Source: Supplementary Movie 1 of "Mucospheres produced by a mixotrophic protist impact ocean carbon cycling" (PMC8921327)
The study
The authors isolated Prorocentrum cf. balticum, a photosynthetic single-celled dinoflagellate 13-16 µm across, from shelf water off Sydney, Australia. They grew it with and without bacteria and other microalgae, and studied its nutrition and behaviour.

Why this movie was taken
It records the behaviour of live cells in culture. It is a compilation of clips separated or labelled by text, not one continuous recording. Labels give magnification and playback speed where stated (one clip is 400x, shown at 2x speed). The visible clip looks like transmitted-light colour microscopy without a fluorescent marker; golden-brown is the chloroplast colour of P. cf. balticum. The text links this movie to co-culture with the cryptophyte Rhodomonas salina (about 12 µm long), but the partner species in each clip, and whether all clips use the same microscope, are not certain. No clock or scale bar is visible in the frames checked.

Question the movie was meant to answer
How do P. cf. balticum cells behave in culture, and what, if anything, happens between them and the other microbes around them?

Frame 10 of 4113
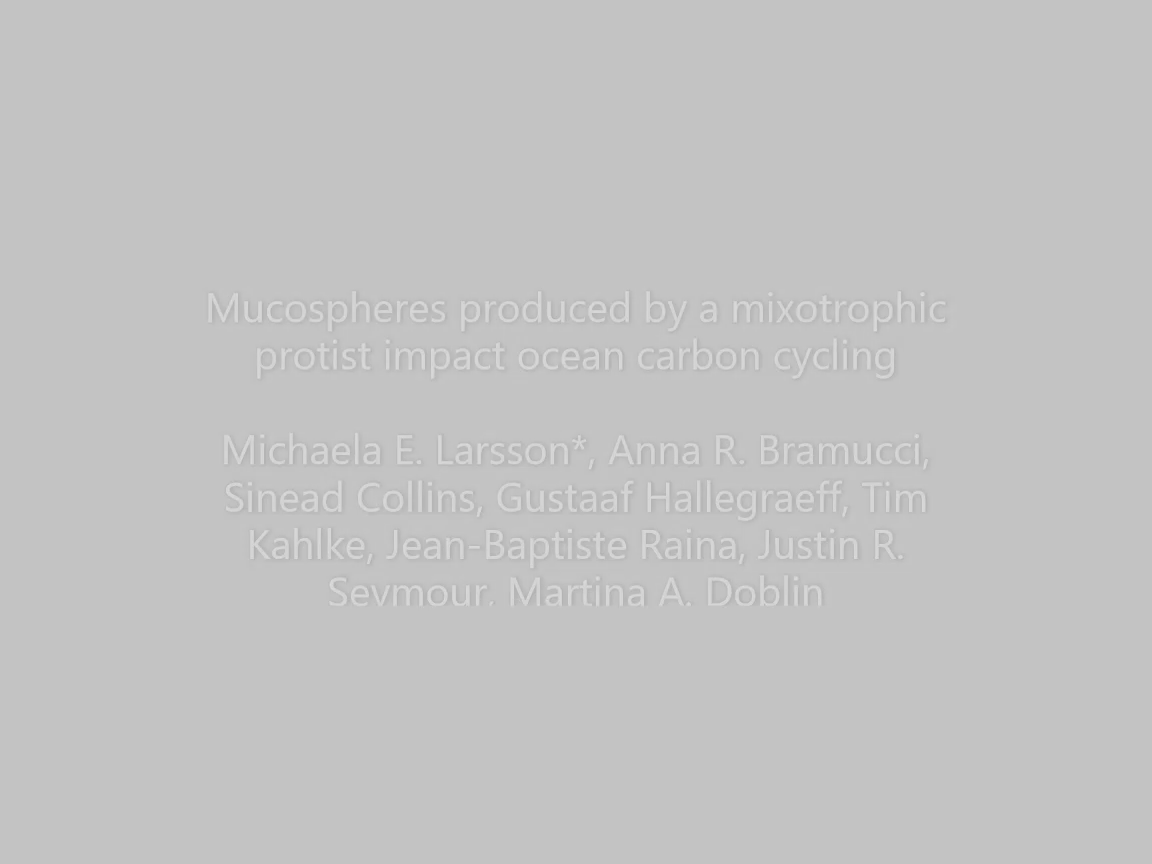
Prorocentrum cf. balticum is a single-celled dinoflagellate that fixes carbon in golden-brown chloroplasts. As in other Prorocentrum, two large cellulose plates probably enclose the cell, and two unlike flagella emerge from pores at its anterior end, one pulling the cell forward while the other helps it turn and spin. Many dinoflagellates are mixotrophs: they photosynthesise but also engulf prey, which can supply nitrogen and phosphorus when dissolved nutrients run short. Dinoflagellates can also release polysaccharide-rich mucilage, often as an outlet for carbon fixed beyond what growth can use. A sticky gel around a small swimmer could catch bacteria and algae, and if abandoned with particles attached it could sink and carry carbon downward.

The cultures put this cell among possible prey, perhaps including the motile cryptophyte Rhodomonas salina. The clips should let us ask whether the dinoflagellate secretes such a structure, whether other microbes are attracted, trapped or simply bump into it, and whether any are eaten.

No living system is in view yet. The frame is a title card that names "mucospheres" made by a "mixotrophic protist", so it states the authors' conclusion, but secretion, capture and feeding all remain to be shown by the cells themselves.

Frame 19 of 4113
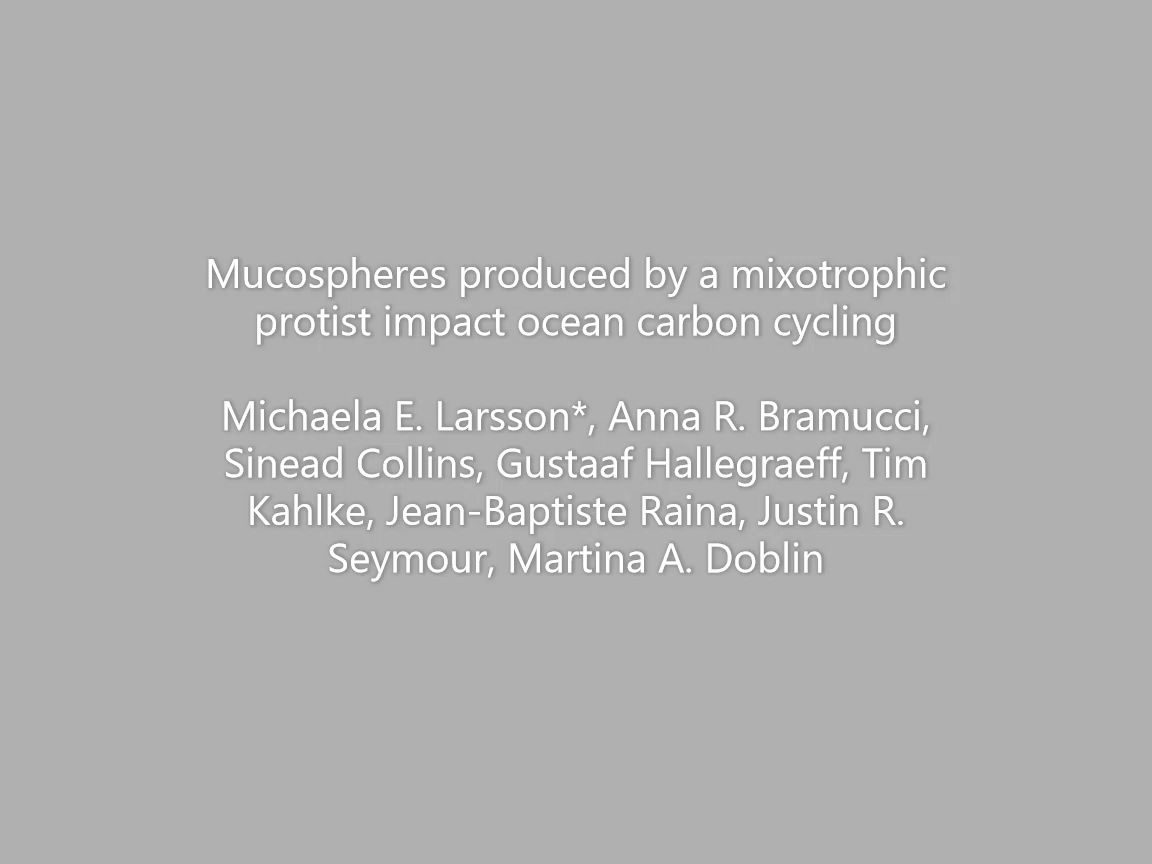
No cell has come into view over this interval: the title card has only faded in fully, so P. cf. balticum and its partners have done nothing we can read, and the questions about secretion, capture and feeding stand where they were.

The title, now plainly legible, does set out a chain the cells would have to support. The dinoflagellate would have to make the mucus sphere itself, rather than meet gel shed by bacteria or dying algae, and "impact ocean carbon cycling" further requires that this carbon leave the surface, probably by spheres being abandoned and sinking. Live clips of single cells could show the first step, and perhaps trapping and ingestion. Sinking rates and carbon export would need separate measurements, so even the best footage here can support only the cellular part of that claim.

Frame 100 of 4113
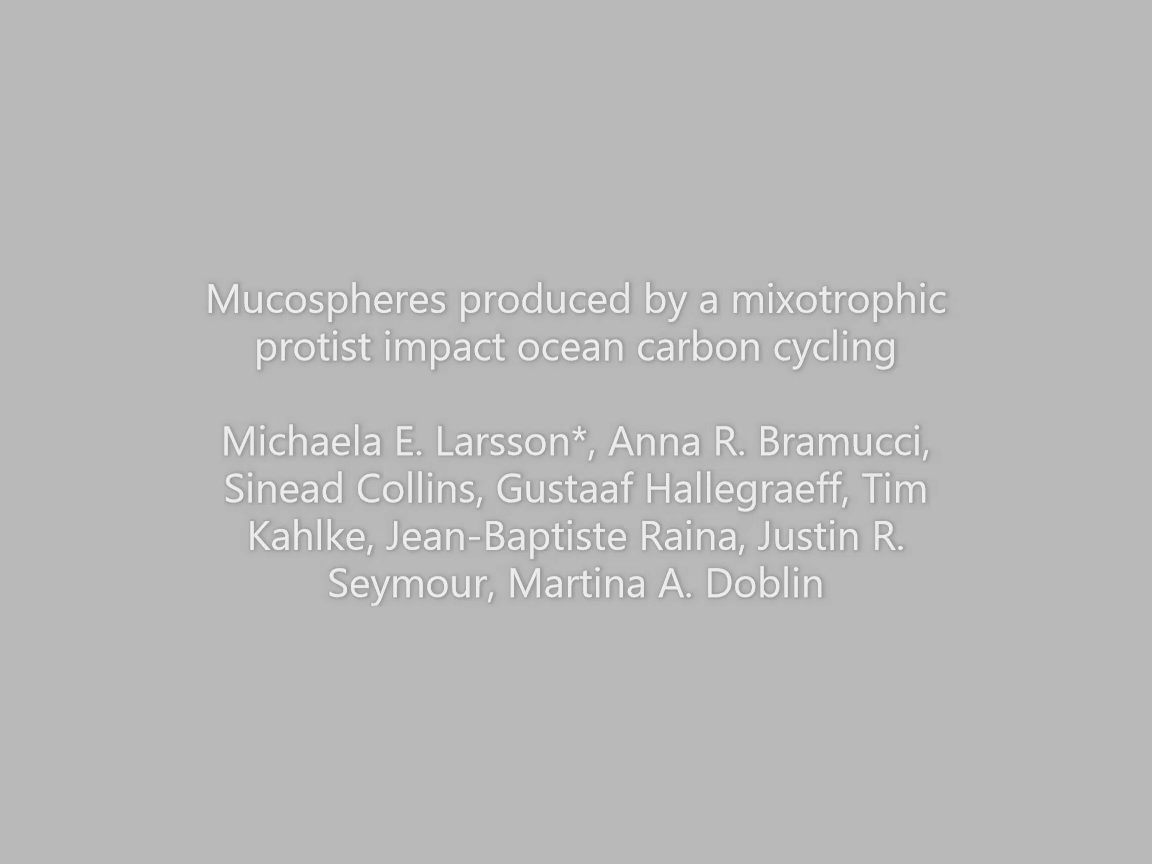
P. cf. balticum has still not come into view: the title card is beginning to fade, so this interval adds nothing about how the cells swim, secrete or feed.

One property of mucilage matters for reading whatever clips follow. Such gels are mostly water and bend light almost as the surrounding seawater does, so in unlabelled transmitted light a mucus sphere could be nearly invisible. Its presence would probably have to be inferred from other cells: bacteria or algae held at a fixed distance from the dinoflagellate, swimmers that stop abruptly or struggle in place, or particles that move together as if tethered. A clear zone around a cell would be weaker evidence, because currents driven by its flagella could also push particles away.

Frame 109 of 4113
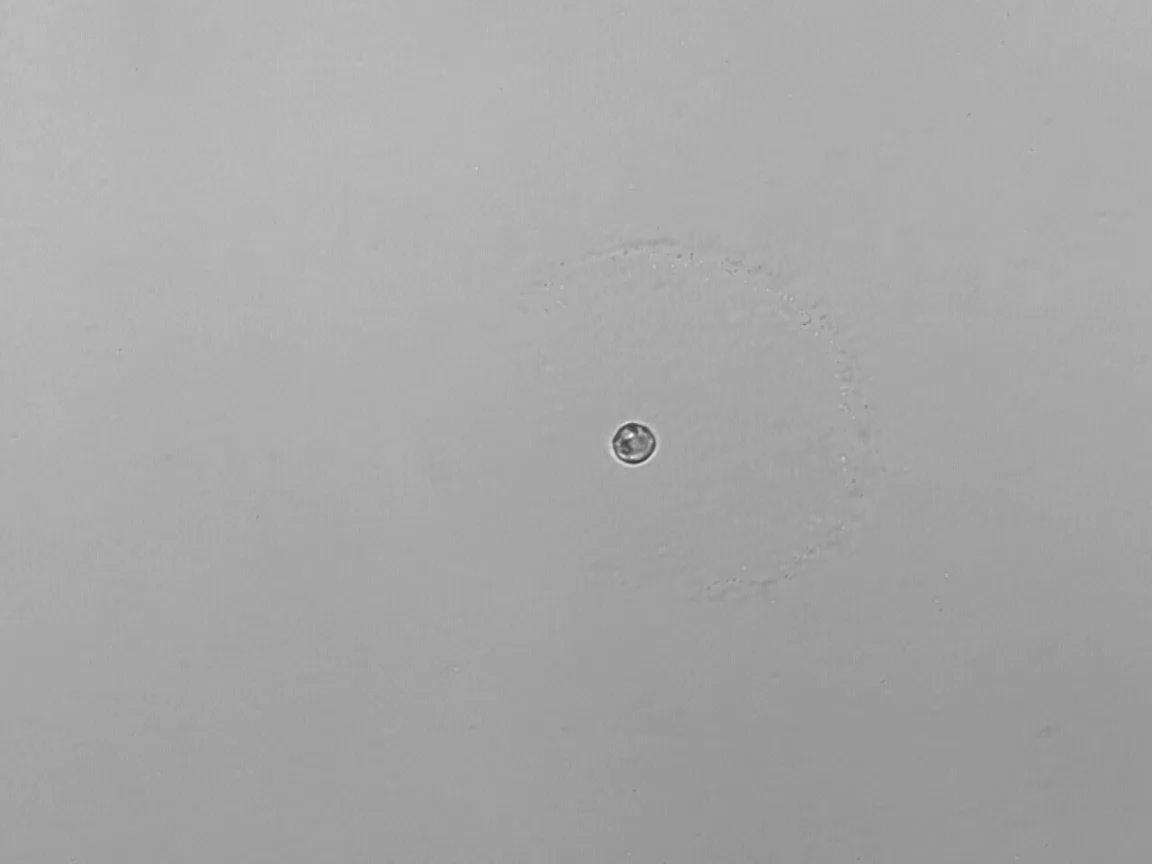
A single rounded cell, almost certainly P. cf. balticum, now sits inside what is probably its mucosphere, a shell or ball of hydrated gel mostly invisible except where particles mark its boundary. Specks about the size of bacteria or small debris line a broken arc around the cell. Taking the cell as 13-16 µm wide, the outlined structure would span roughly 100-130 µm, about eight cell diameters. The interior looks as clear as the surrounding water, as expected of a gel that hardly bends light.

The cell lies off the arc's centre and holds its position over these few frames, as does the arc. Particles adhering to a sticky outer surface would explain the pattern, but flagellar currents sweeping debris outward could also leave a clear zone. The arc's missing side may be out of focus, bare of particles or open. The structure already exists when this clip begins, so its secretion, and any trapping, remain unseen.

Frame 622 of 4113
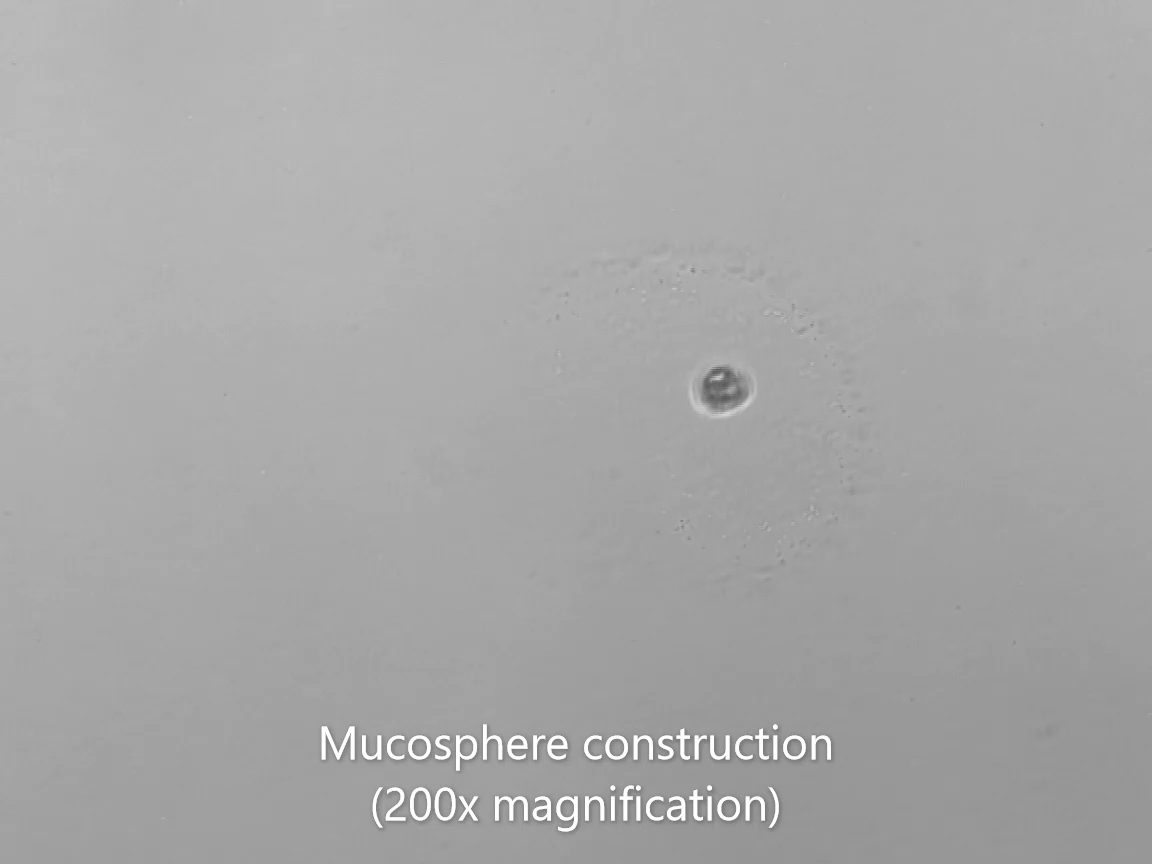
*P. cf. balticum* alternates between turning at one fixed spot and darting through its mucosphere. It first stays at a parking place off the sphere's centre, looping over only 3-5 µm while its bright inclusions rearrange, as a cell rotated by its flagella would. It then makes two bouts of darts, each ranging over roughly 50 µm without crossing the particle-lined boundary. Between them it returns to within a few micrometres of the same spot, and after the second it hangs almost still about two cell widths away, beyond the sphere's approximate centre.

Close relatives also rotate at fixed positions near the trap wall, drawing water and particles in, and jump between such periods (PMC10384473). Inflow is therefore a plausible purpose here, but no current is visible.

The boundary does not follow the cell, so a stationary gel wall explains it better than a zone cleared by flagellar currents. The tighter set of particles that appears when the cell blurs is probably another slice of a curved shell. The caption calls this "construction", yet no mucus release, growth or prey interaction is visible.

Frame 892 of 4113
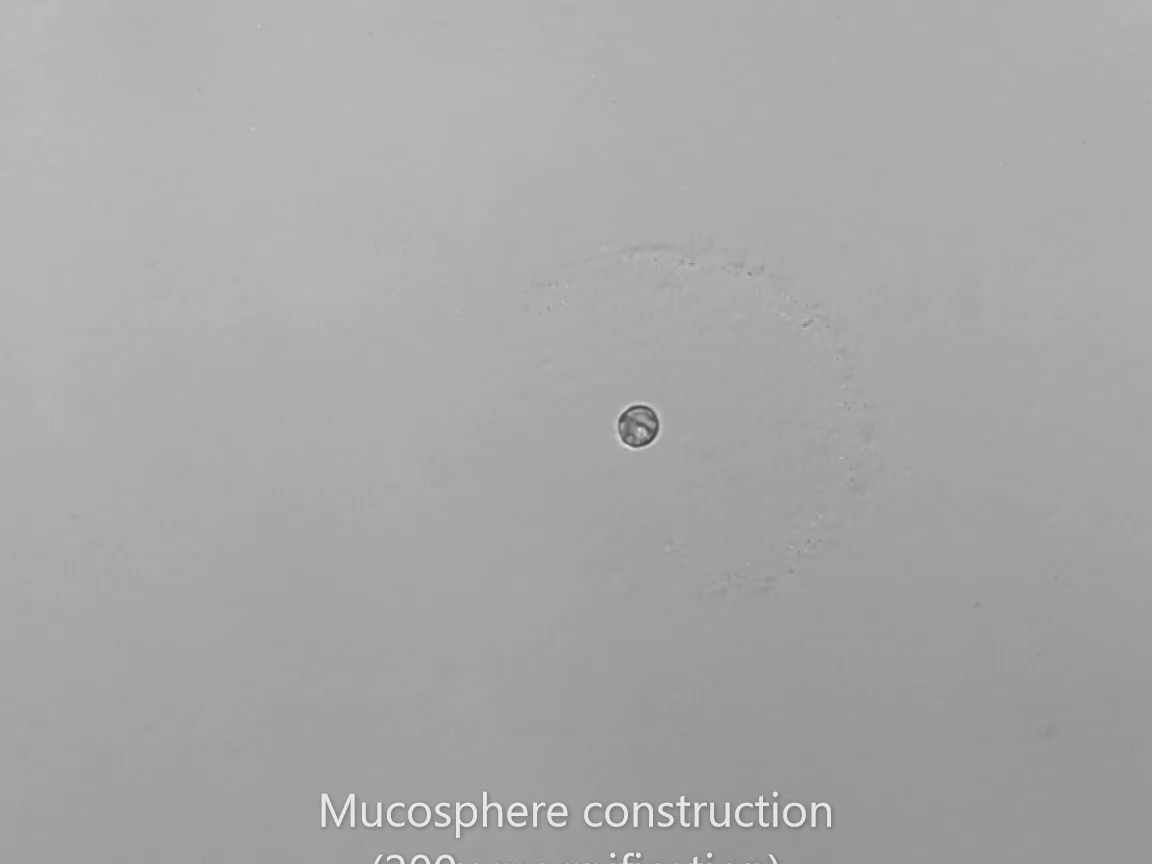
*P. cf. balticum* returns to its parking place and resumes turning there, so this is a preferred position and not a chance stop. It first hangs still, then makes one short bout of darts, out toward the wall and back across the interior. It ends within a few micrometres of the spot it used earlier in the clip and stays, looping over 3-5 µm while its inclusions keep rearranging. Using one position repeatedly fits a cell attached to the wall by a flagellum, as reported for rotating cells in related species (PMC10384473), although no attachment is visible here.

The interior must be loose, watery or hollow enough to let a cell through. The wall particles neither follow the cell nor get visibly dragged, so bulk flow did not carry it.

The wall itself does not enlarge: in matching focus its radius is unchanged to within about 3 µm from the clip's start to its end, and the same side of the arc remains populated. The caption's "construction" is therefore not seen as growth here. Repeated turning could still distribute mucilage or draw in particles, but that is a guess, and no prey has arrived.

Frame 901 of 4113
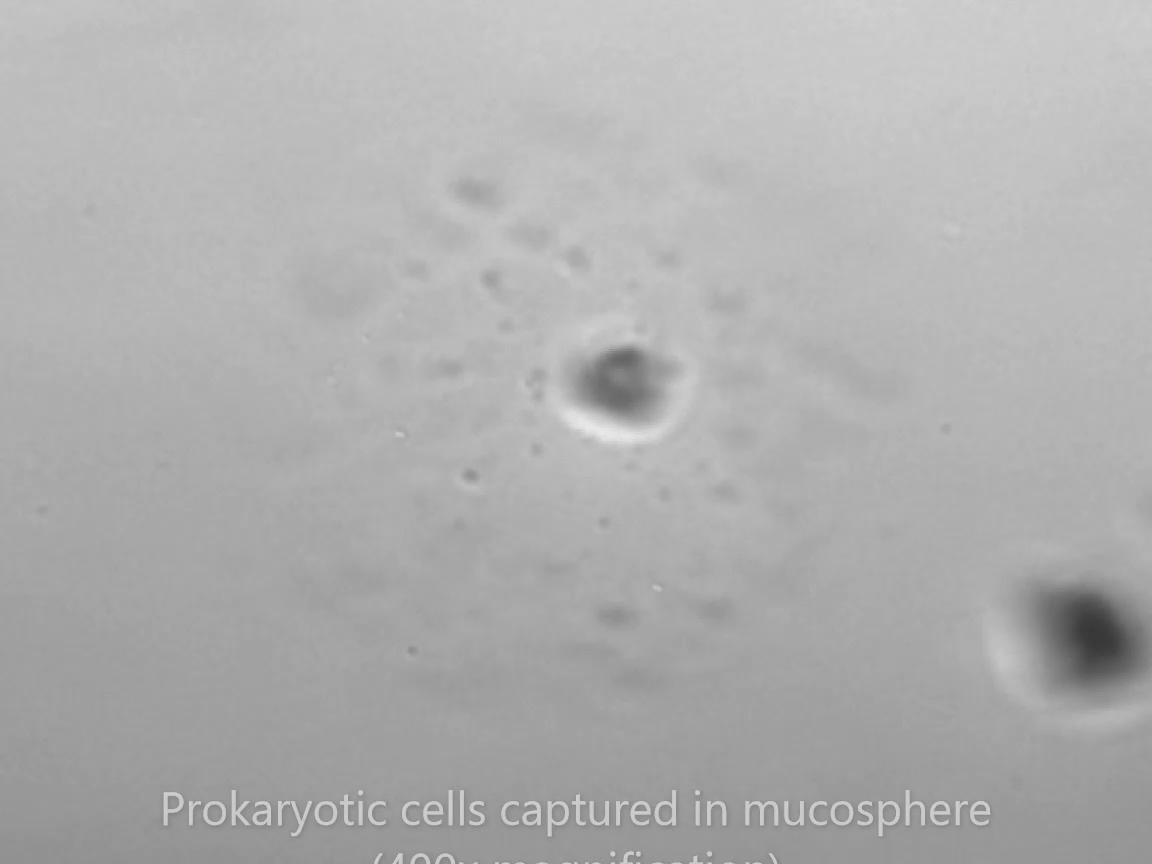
A different *P. cf. balticum* cell now sits amid a loose cloud of small particles, probably bacteria held on or in its mucosphere. The sharpest specks are about 1-2 µm, a bacterial size. The cloud spans at least five diameters of the cell's blurred outline; because defocus inflates that outline, the true width is probably 100 µm or more. Many particles are blurred to different degrees, so they lie at several depths. Together with the blurred cell, this suggests the focus is on part of a curved shell above or below it, although particles could also be embedded throughout the gel.

Cell and most particles keep their places over these few frames, as trapped bacteria should, but the interval is too short to rule out slow drift or non-motile debris. The caption says the prokaryotes are "captured", yet no arrival, sticking or ingestion is seen. A second, more strongly blurred body lies outside the cloud at another depth. Its dark, angular outline looks more like a clump than a cell, and nothing shows a mucosphere of its own.

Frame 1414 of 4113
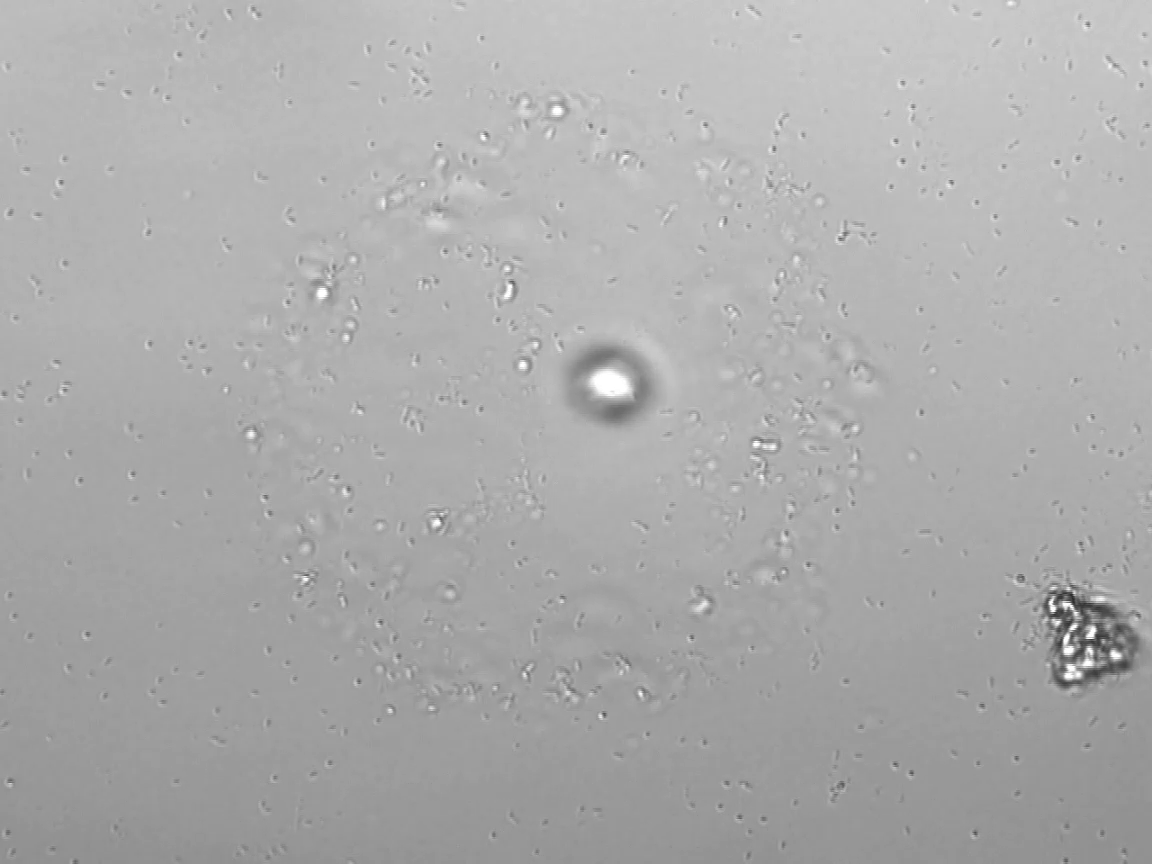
The mucosphere holds bacteria up in the water in a three-dimensional shell, with *P. cf. balticum* suspended inside. As focus passes through it, the sharp particles first form a small ring around the cell, then a wider one: successive slices of a curved wall, not growth. At those heights the water outside is nearly empty, so a gel probably supports these particles. Scaled to the sharply focused cell, the shell spans roughly 115-140 µm.

The final plane shows many rods and dots, some about 2 µm long and bacteria-like, inside and outside the outline. They probably lie on the chamber floor, so they are not evidence of capture. The ring stays wide here, so the mucosphere may rest on the floor, perhaps flattened. The dark body outside sharpens into an irregular, granular clump, probably debris or aggregate, with specks gathered around it.

The dinoflagellate keeps its place; neither bacterial arrival nor ingestion is seen. In the same species, the DNA stain SYBR Green has been used to show prokaryotes immobilised in the mucosphere (PMC12125498), which supports reading these particles as bacteria.

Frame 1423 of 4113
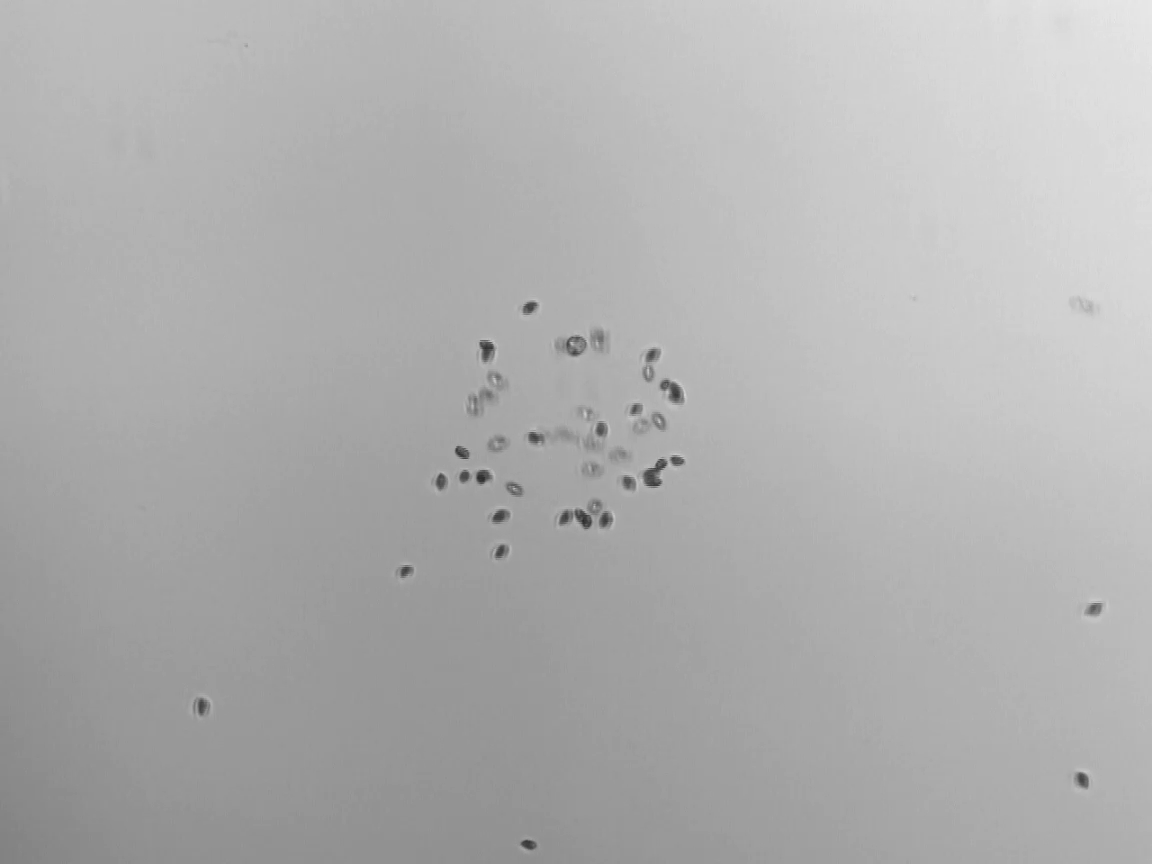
A mucosphere now probably holds algal prey: a new, lower-magnification clip shows about 35 small, dark, oval cells packed into a rounded cluster. Their shape fits the cryptophyte Rhodomonas salina, although no label confirms it. Taking them as 12 µm long, the cluster spans roughly 170-180 µm. Many sharp cells lie around its edge, while many toward the middle are blurred, as expected if cells stud a curved shell at several depths.

Only a handful of similar cells are scattered through the rest of the field, making the cluster on the order of a hundred times denser per area. Random swimming alone would not readily produce that; sticky gel, chemical attraction or both could. Clumping without a mucosphere also remains possible, since no gel edge shows.

One larger, rounder cell near the cluster's edge could be P. cf. balticum, about 15 µm on this scale. The clip opens with the cluster already formed, so attraction, sticking and feeding remain unseen.

